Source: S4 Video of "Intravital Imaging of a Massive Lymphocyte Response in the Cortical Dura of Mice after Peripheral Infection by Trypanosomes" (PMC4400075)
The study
The authors infect mice with Trypanosoma brucei brucei, the parasite used to model sleeping sickness, by intraperitoneal injection. They then use a two-photon microscope to film the meninges and superficial brain of anaesthetised mice through the thinned, unopened skull, following parasites and immune cells at different times after infection.

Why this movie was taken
It is part of the basic description of the parasites in the cortical meninges, 32 days after infection with strain GVR35. Green: trypanosomes expressing GFP. Blue: collagen fibres (second harmonic signal, below 490 nm). Faint magenta: blood marker (quantum dots, according to a matching figure) in vessels. Mouse strain is not stated for this movie; probably C57BL/6. Single panel, one nominal XY plane, with fluorescence excited over a depth of more than 5 µm; excitation 864 nm. Frame width 212 µm; anterior is up, left lateral to the left. 8.3 frames per second; the printed clock runs from 0 to about 12 s.

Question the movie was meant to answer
Where are the trypanosomes relative to vessels and collagen, how many are there, and do they move, and if so how?

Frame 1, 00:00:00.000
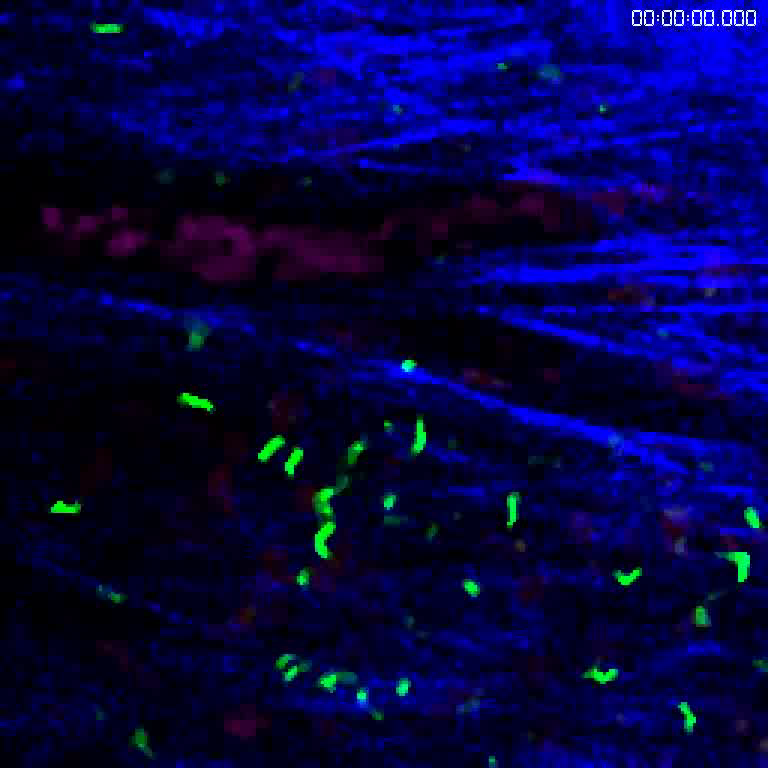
Trypanosomes have settled in large numbers in the cortical meninges of this mouse, 32 days after infection, and most lie in the tissue outside the labelled vessel. The meninges are thin, collagen-rich connective tissue layers carrying blood vessels over the brain. *T. b. brucei* lives extracellularly, and its single flagellum, attached along the body by an undulating membrane, bends the whole cell in waves as it swims. From other work, parasites leave the blood during infection and occupy tissue spaces, including the meninges. The movie asks whether these parasites swim, and whether vessels or collagen guide or confine them.

The blood marker fills one vessel unevenly, perhaps because the plane only grazes it. Collagen is dense anterior to the vessel, and oblique bundles run posterior to it. Some two dozen bright GFP profiles, plus fainter ones, lie mainly posterior to those bundles, in sparser collagen, with few anteriorly and none clearly inside the vessel. Their headings vary, with no obvious shared alignment to the fibres. Many profiles are under 10 µm, shorter than a whole trypanosome (about 20–30 µm), so they are probably bodies slanting through the optical section. One sinuous chain, about 30 µm long, could be one undulating parasite or two end to end. Bent shapes suggest flagellar beating, but a single frame cannot show movement.

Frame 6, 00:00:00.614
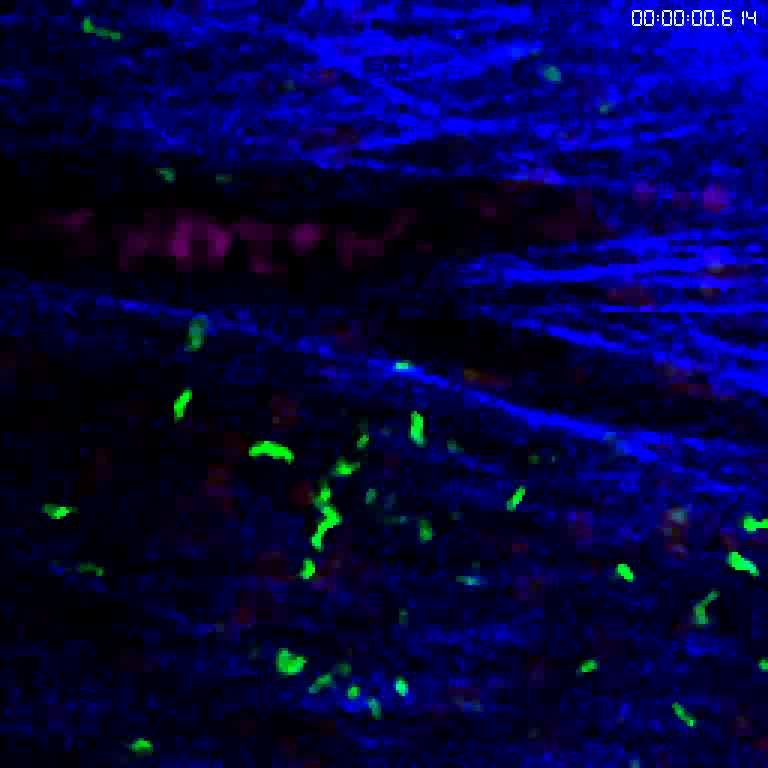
The trypanosomes are alive and beating, but over 0.6 s most writhe in place rather than travel. The collagen bundles hold still, so the movement belongs to the parasites and not to the tissue. Just posterior to the oblique bundles, one parasite folds and swings from lying along the vessel's axis to nearly perpendicular, while its centre shifts only about 4 µm. Others bend, straighten or tilt within a body length, and the sinuous chain changes its curves but keeps its place. Dynein-driven flagellar waves probably power this; in culture they beat at roughly 10–20 Hz, too fast to follow at 8.3 frames per second. Attachment, crowding or matrix could each limit progress, and the frames cannot separate these.

Two neighbouring short profiles join into one arch about 12 µm long, so they were probably parts of one parasite. The vessel's patchy marker rearranges every frame, which suggests unlabelled blood cells flowing through labelled plasma rather than the grazing plane I proposed earlier.

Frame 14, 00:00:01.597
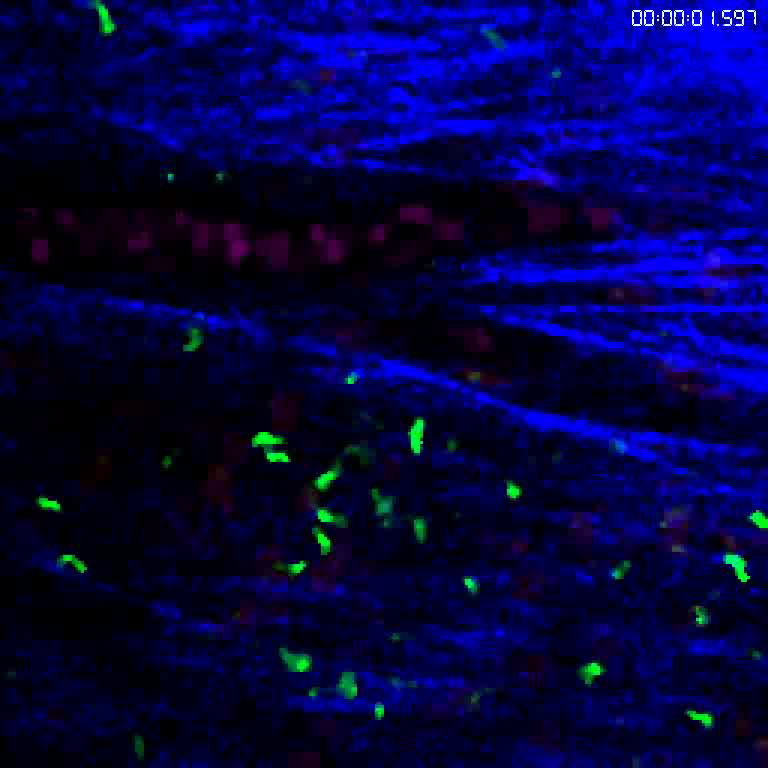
At least two trypanosomes now make real headway, while most still writhe in place. One, lying on the oblique collagen bundle, drifts slowly at first and then speeds up toward the animal's left, covering about 13 µm in 1 s. It angles off the posterior edge of the bundle, so the fibre is not clearly acting as a track. The other is the parasite that had just swung perpendicular to the vessel: it heads off along its new axis and goes about 15 µm posteriorly through sparser collagen, so here turning set the heading for a run. Its profile shortens and dims on the way, probably because it is swimming obliquely out of the optical section. Free swimmers in culture reach up to about 20 µm/s (PMC3499580), so this matrix evidently does not stop all progress. Attachment or local crowding may hold the others.

A nearby arched parasite folds into two adjacent limbs. The sinuous chain separates into pieces with different headings, which favours several clustered parasites over one long cell, although a single body weaving through the section could also look broken.

Two small profiles just anterior to the vessel keep their places while the blood pattern beside them keeps changing. They lie roughly 11–13 µm beyond the edge of the labelled plasma, in a band poor in both marker and collagen, so they are probably outside the blood, in or around the vessel wall.

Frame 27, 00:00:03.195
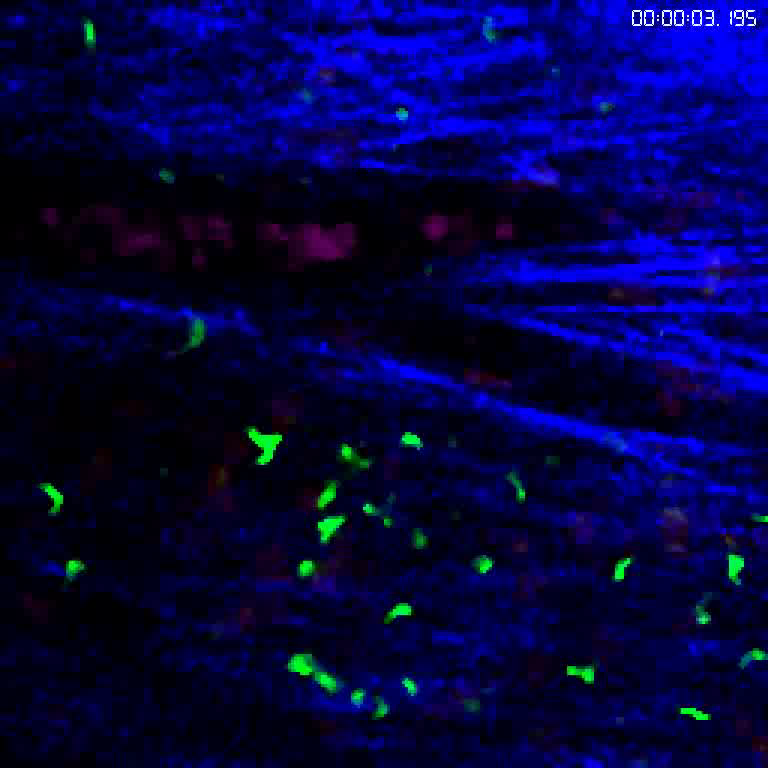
Most trypanosomes keep reorienting around nearly fixed positions, so over 1.6 s their beating produces turning more than transport. In the sparse collagen, one swings from roughly perpendicular to the vessel to nearly parallel in under a second, its centre moving only a few micrometres. Tethering, crowding or frequent reversals could all explain this.

The animal-left swimmer beside the oblique bundle dims and is lost within about 0.5 s, probably leaving the optical section. Elsewhere, a faint spot lengthens into a bright arc with little lateral shift, as expected of a body tilting into the section. Parasite number in one plane therefore fluctuates without parasites necessarily arriving or leaving.

The pair of limbs I read as one folded parasite briefly shows about four arms and ends Y-shaped, so two crossing cells are likelier, though a dividing cell is possible.

Just anterior to the vessel, one profile brightens and its neighbour fades, both staying put as the blood pattern changes, still consistent with sitting outside the flow.

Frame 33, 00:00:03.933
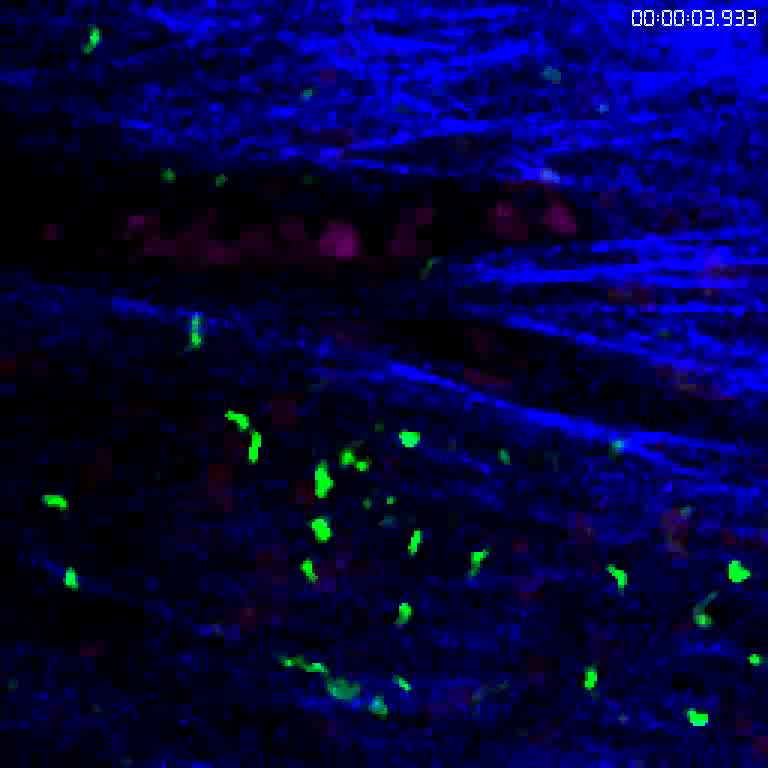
The trypanosomes still spend most of their beating on shape change, and one cluster now shows how far they can fold. The Y-shaped profile in the sparse collagen first gathers into a compact mass, then within about 0.4 s opens into a hooked arc some 16 µm long, its centre shifting only about 7 µm. The arc is within one trypanosome's length, so my two-cell reading is weaker and a single folding parasite is plausible again. A brief side branch and a notch along the arc still allow two cells.

Nearby, two parasites briefly line up almost end to end and then separate with little displacement, so they probably just touched or overlapped rather than being joined. The posterior-most group likewise fuses for about 0.25 s into a nearly continuous band some 25 µm long and breaks up again. Several bodies weaving through the section would do this, but the band is also about the length of one trypanosome.

Along the vessel, small profiles beyond both sides of the plasma brighten without being carried off as the blood pattern rearranges, which further supports an extravascular position.

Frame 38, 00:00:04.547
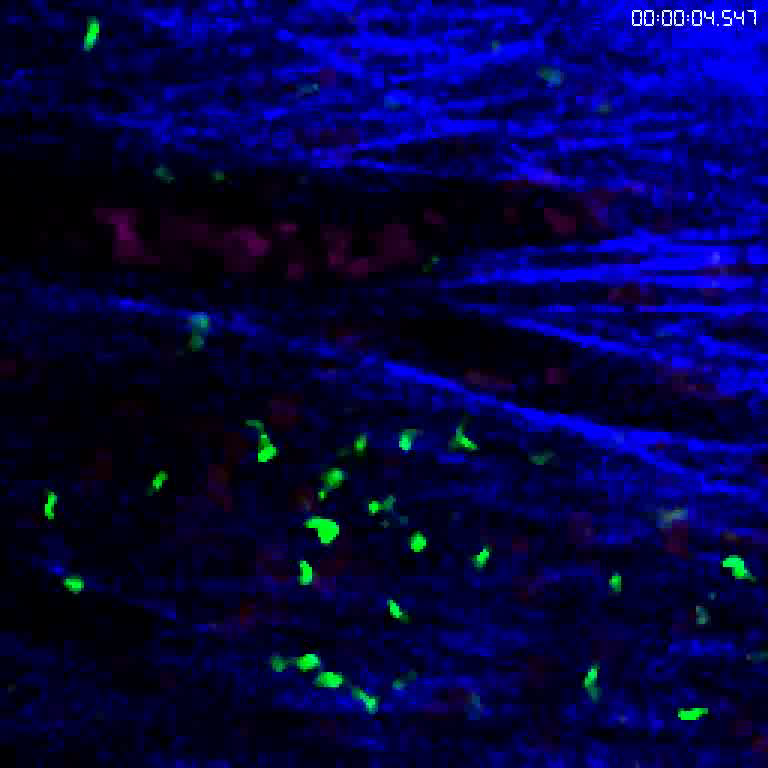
Trypanosomes keep moving through the depth of the meninges as well as within the plane, so several enter or leave view while staying nearly in place. Just posterior to the oblique bundle, a parasite appears within about 0.25 s, lies along the vessel's axis, then bends into a forked shape. On the animal-left side another brightens over about 0.4 s with little lateral shift, and the one nearest the vessel's posterior side dims in place. Tilting into or out of the section probably explains all three.

The hooked arc stays mostly continuous while shifting about 5 µm and shortening, which favours one flexible parasite over two. A neighbour farther to the animal's left turns nearly perpendicular in about 0.4 s without travelling. In the central group, profiles briefly align into a chain about 20 µm long and break apart again; one body or two could do this.

The margin profiles still hold position beside changing blood. Marker also flickers in the dark gap between collagen bundles, perhaps a vessel branch.

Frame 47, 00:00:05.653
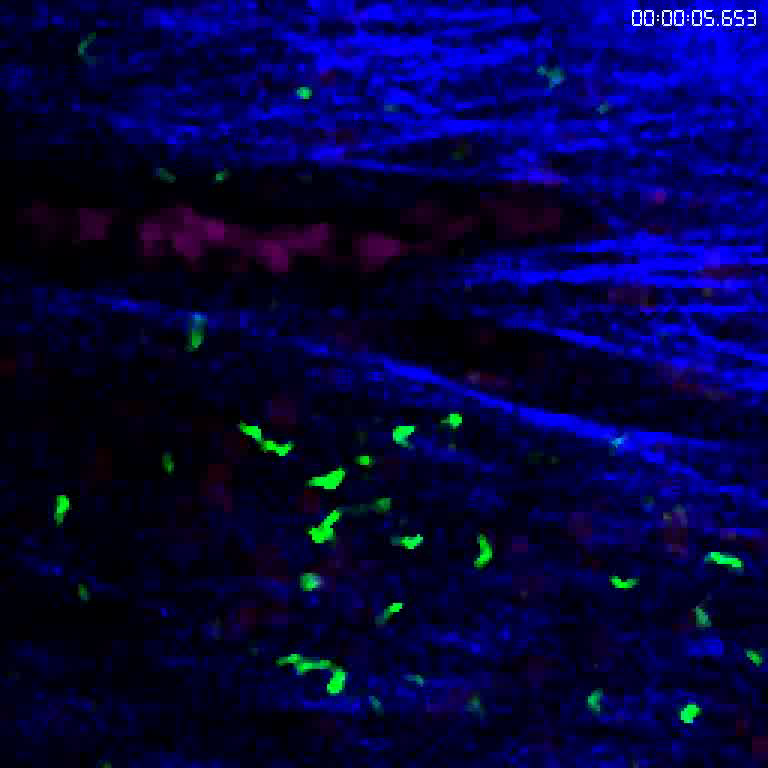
Trypanosomes continue to turn faster than they travel, and even prolonged writhing gains them little ground. In the sparse collagen the hooked arc parts within about 0.12 s into two short bodies whose centres lie some 9 µm apart. They beat separately for about 0.8 s and then meet again in a bent profile about 16 µm long, still within a few micrometres of where it began. Two cells repeatedly touching would do this, as would one cell whose middle dips out of the section, so my one-parasite reading is weaker. Neighbours pivot in place: one on the animal's right turns from nearly perpendicular to parallel with the vessel. Such swinging about a point would fit tethering or rapidly reversing beats; neither is directly visible.

The forked parasite is an exception, moving about 6 µm toward the oblique bundle and shrinking to a compact profile at its edge. In the anterior collagen, a faint profile becomes a bright spot by the end as another nearby dims, probably by tilting.

The parasites anterior to the vessel stay put beside changing blood. Between the collagen bundles, some spots stay fixed and are probably marker-laden or autofluorescent host cells. Separate patches of marker still come and go in the dark gap, so a vessel branch grazing the section remains possible.

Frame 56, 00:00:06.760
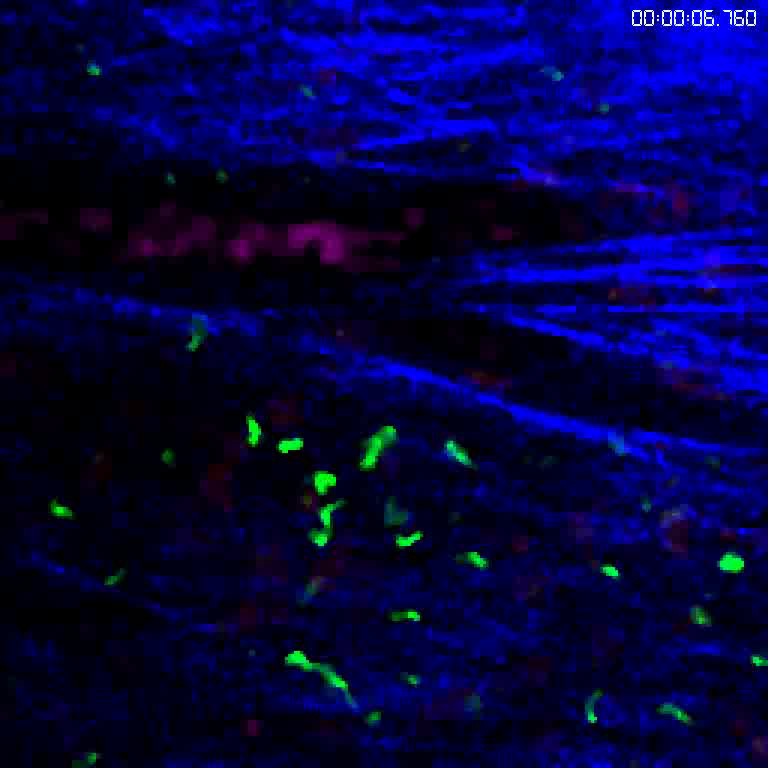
Trypanosomes keep bending and turning in place, and one now shows nearly its full body length. The posterior-most parasite in the sparse collagen, which begins as a long hook, bunches up and then, within about 0.7 s, straightens to roughly 22 µm, as a single flexible cell would. One end shifts only a few micrometres while the other extends, so it may be held there, although ordinary unfolding could look similar. In culture, straighter trypanosomes swim more directionally (PMC3116898), yet this one makes no run here. Nearer the vessel, the bent profile made of two short bodies meets and parts again, ending as two separate profiles, so two neighbouring cells remain possible there.

Near the oblique bundle, two profiles converge into a body about 13 µm long, either overlapping parasites or parts of one cell. On the animal's right, one elongated profile becomes compact while another lengthens, probably through opposite tilting. On the animal's left, a faint parasite travels about 9 µm toward the animal's right, brightening on the way and dimming again, so some headway continues.

The profiles beside the vessel remain in place as the plasma pattern changes, still matching an extravascular position.

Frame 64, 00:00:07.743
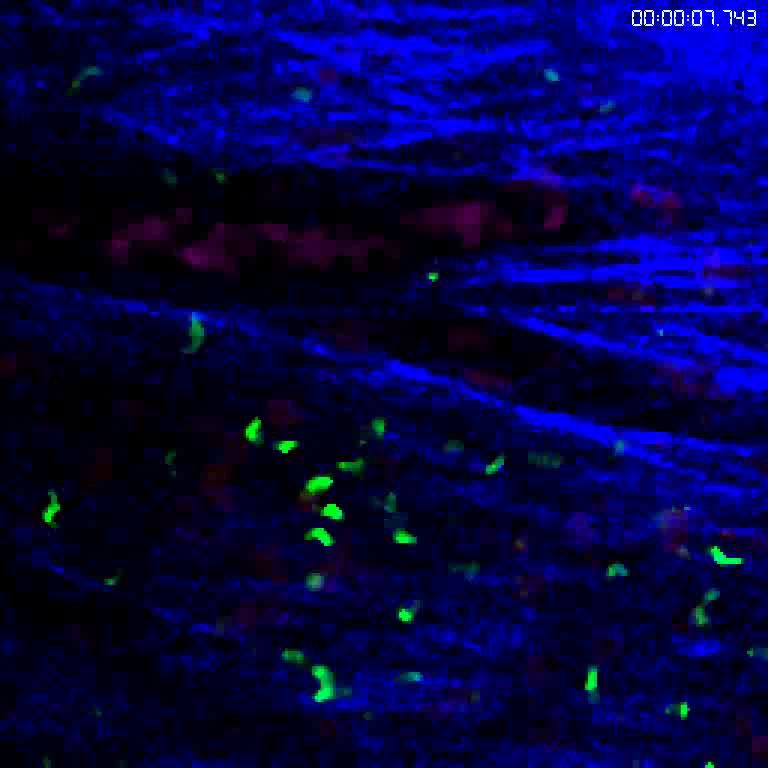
The trypanosomes keep folding faster than they travel, and the straightened parasite at the posterior end of the group did not convert its extension into a run. Within about 0.4 s it collapses into a triangular mass, then sends a thin branch back toward its former end and finishes as a bent body about 10 µm long. A faint spot persists where that end lay, which fits a held end, but a second overlapping cell is again possible.

Near the oblique bundle, the 13 µm profile opens, briefly weaves into a sinuous line and breaks into faint pieces, probably as its body passes through the section. Its neighbour advances about 10 µm toward the animal's right, mostly in the first half second, then slows and pivots, so headway comes in short bursts.

Anterior to the vessel, at the animal-left side where the collagen thins out, a compact parasite bends and lengthens almost in place, so even in sparser matrix beating need not produce travel. Another profile emerges about 6 µm posterior to the labelled plasma, at the tip of the collagen bundles, and stays there while the plasma pattern changes, suggesting that it too is outside the flow.

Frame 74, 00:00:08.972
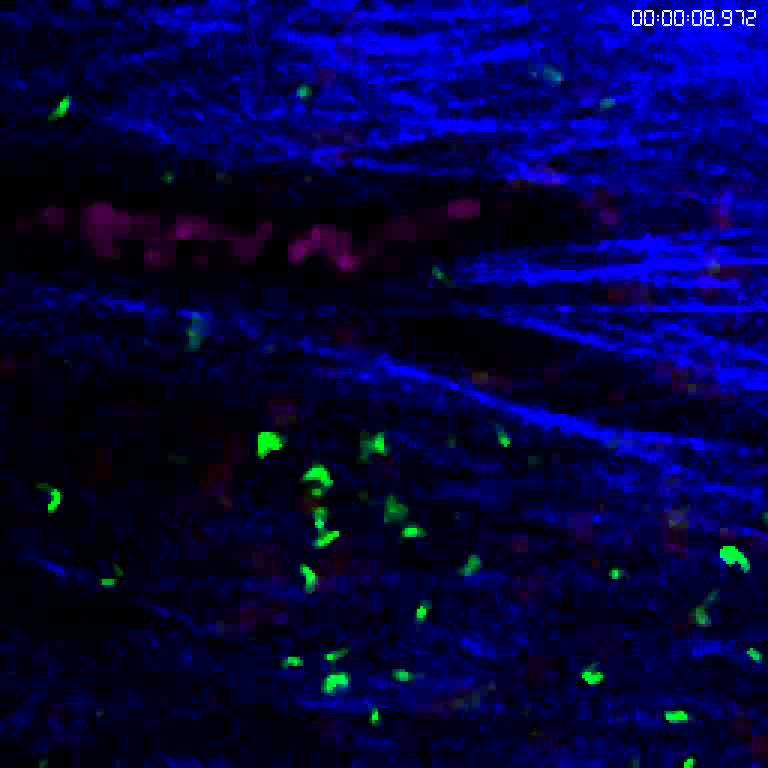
The trypanosomes remain active but confined, and repeated folding over nearly 9 s still returns most of them to the same small territories. In the sparse collagen, two neighbouring profiles join within about 0.6 s and stay as a compact mass, fitting either one parasite drawing its limbs together or two overlapping cells. The posterior-most parasite breaks into several limbs, branches and bunches up again, its centre shifting only about 4 µm; a separate short piece at the end keeps the two-cell possibility open.

Anterior to the vessel near the animal's left, a parasite shifts about 8 µm posteriorly and to the animal's left, roughly half of it in the first quarter second, while brightening. It probably swam or unfolded into the section. Collagen is sparse there, so this does not show that parasites can push through dense matrix.

For a single frame, at clock 8.357, a dim GFP signal coincides with an unusually bright marker spot inside the vessel toward the animal's right. It could be an out-of-focus parasite carried in the blood, or a passing labelled blood cell.

The parasite at the collagen tip beside the vessel dims in place, probably by tilting. The profiles anterior to the vessel hold position beside changing plasma, as before.

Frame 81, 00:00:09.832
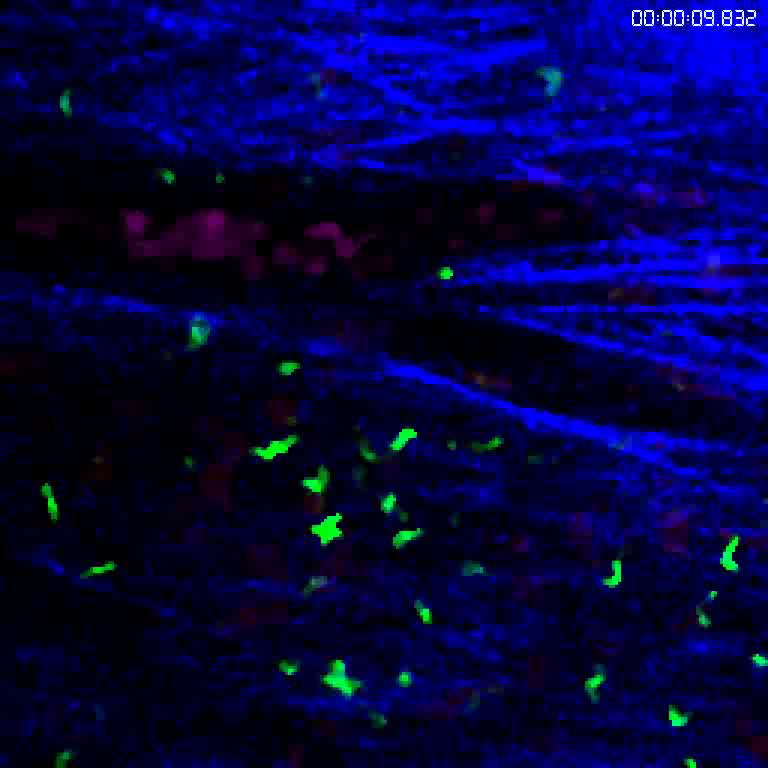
At least one trypanosome is now seen in the bloodstream itself. A bright, elongated GFP profile about 10 µm long lies along the vessel's axis within the labelled lumen at clock 9.095, and is absent 0.12 s before and after. Flow probably swept it through; leaving the visible vessel segment that quickly would need roughly 0.65 mm/s or more, far faster than swimming, although it could instead have left the optical section. Line scanning of a moving body makes its length unreliable. The profiles beside the vessel hold position meanwhile, which strengthens the view that they sit outside the flow. The one at the tip of the collagen bundles dims and then brightens in place.

In the sparse collagen, the compact mass stays bunched for about 0.4 s, then opens into a body about 12 µm long. Its neighbours' stacked limbs gather into a star-shaped mass, as one folding parasite or overlapping cells could do. Another parasite emerges beside the animal-left end of the oblique bundle, about 25 µm from the vessel, and stays there, probably having risen or tilted into the section.

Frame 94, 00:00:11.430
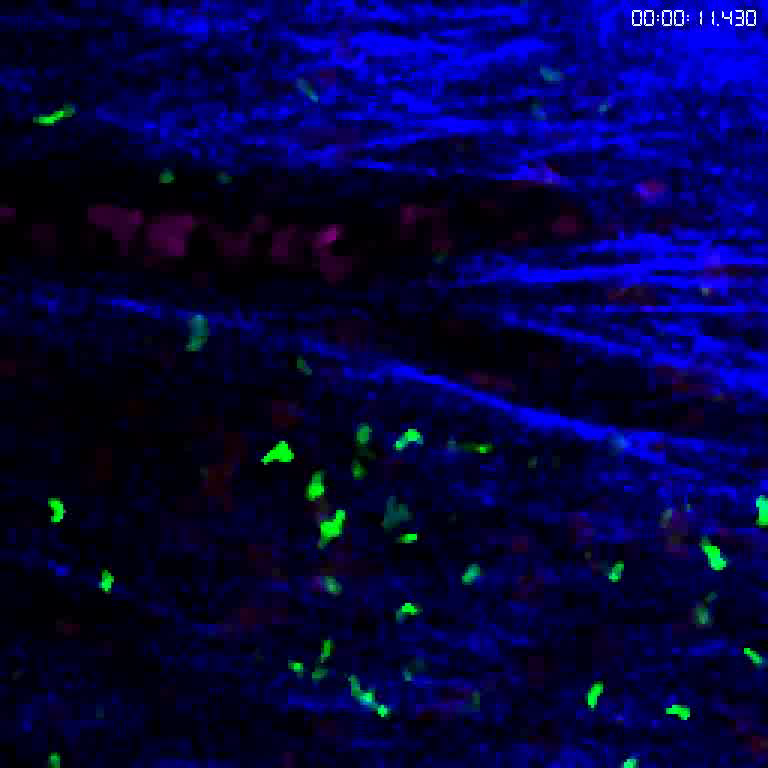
The trypanosomes keep folding and pivoting to the end of this interval, and coiling probably explains some of the compact masses. In the sparse collagen, the star-shaped mass rounds up, briefly encloses a dark centre at about 10.6 s, as a looped body could, then reopens into a bent profile without leaving its place. Its neighbour toward the animal's left shortens from about 12 µm into a compact mass within about 0.4 s and stays mostly bunched.

The posterior-most mass instead unravels over about 0.7 s into a thin oblique line and a separate limb. Together they span some 25 µm, so one long weaving parasite or two cells coming apart would both fit.

Anterior to the vessel, the parasite on the animal's left swings from nearly perpendicular to the vessel to nearly parallel, its centre shifting about 5 µm. The parasite at the collagen tip holds position but fades after about 10.3 s, probably tilting or sinking out of the section. No second parasite is seen in the flowing blood, while three profiles beside the vessel still hold their places.

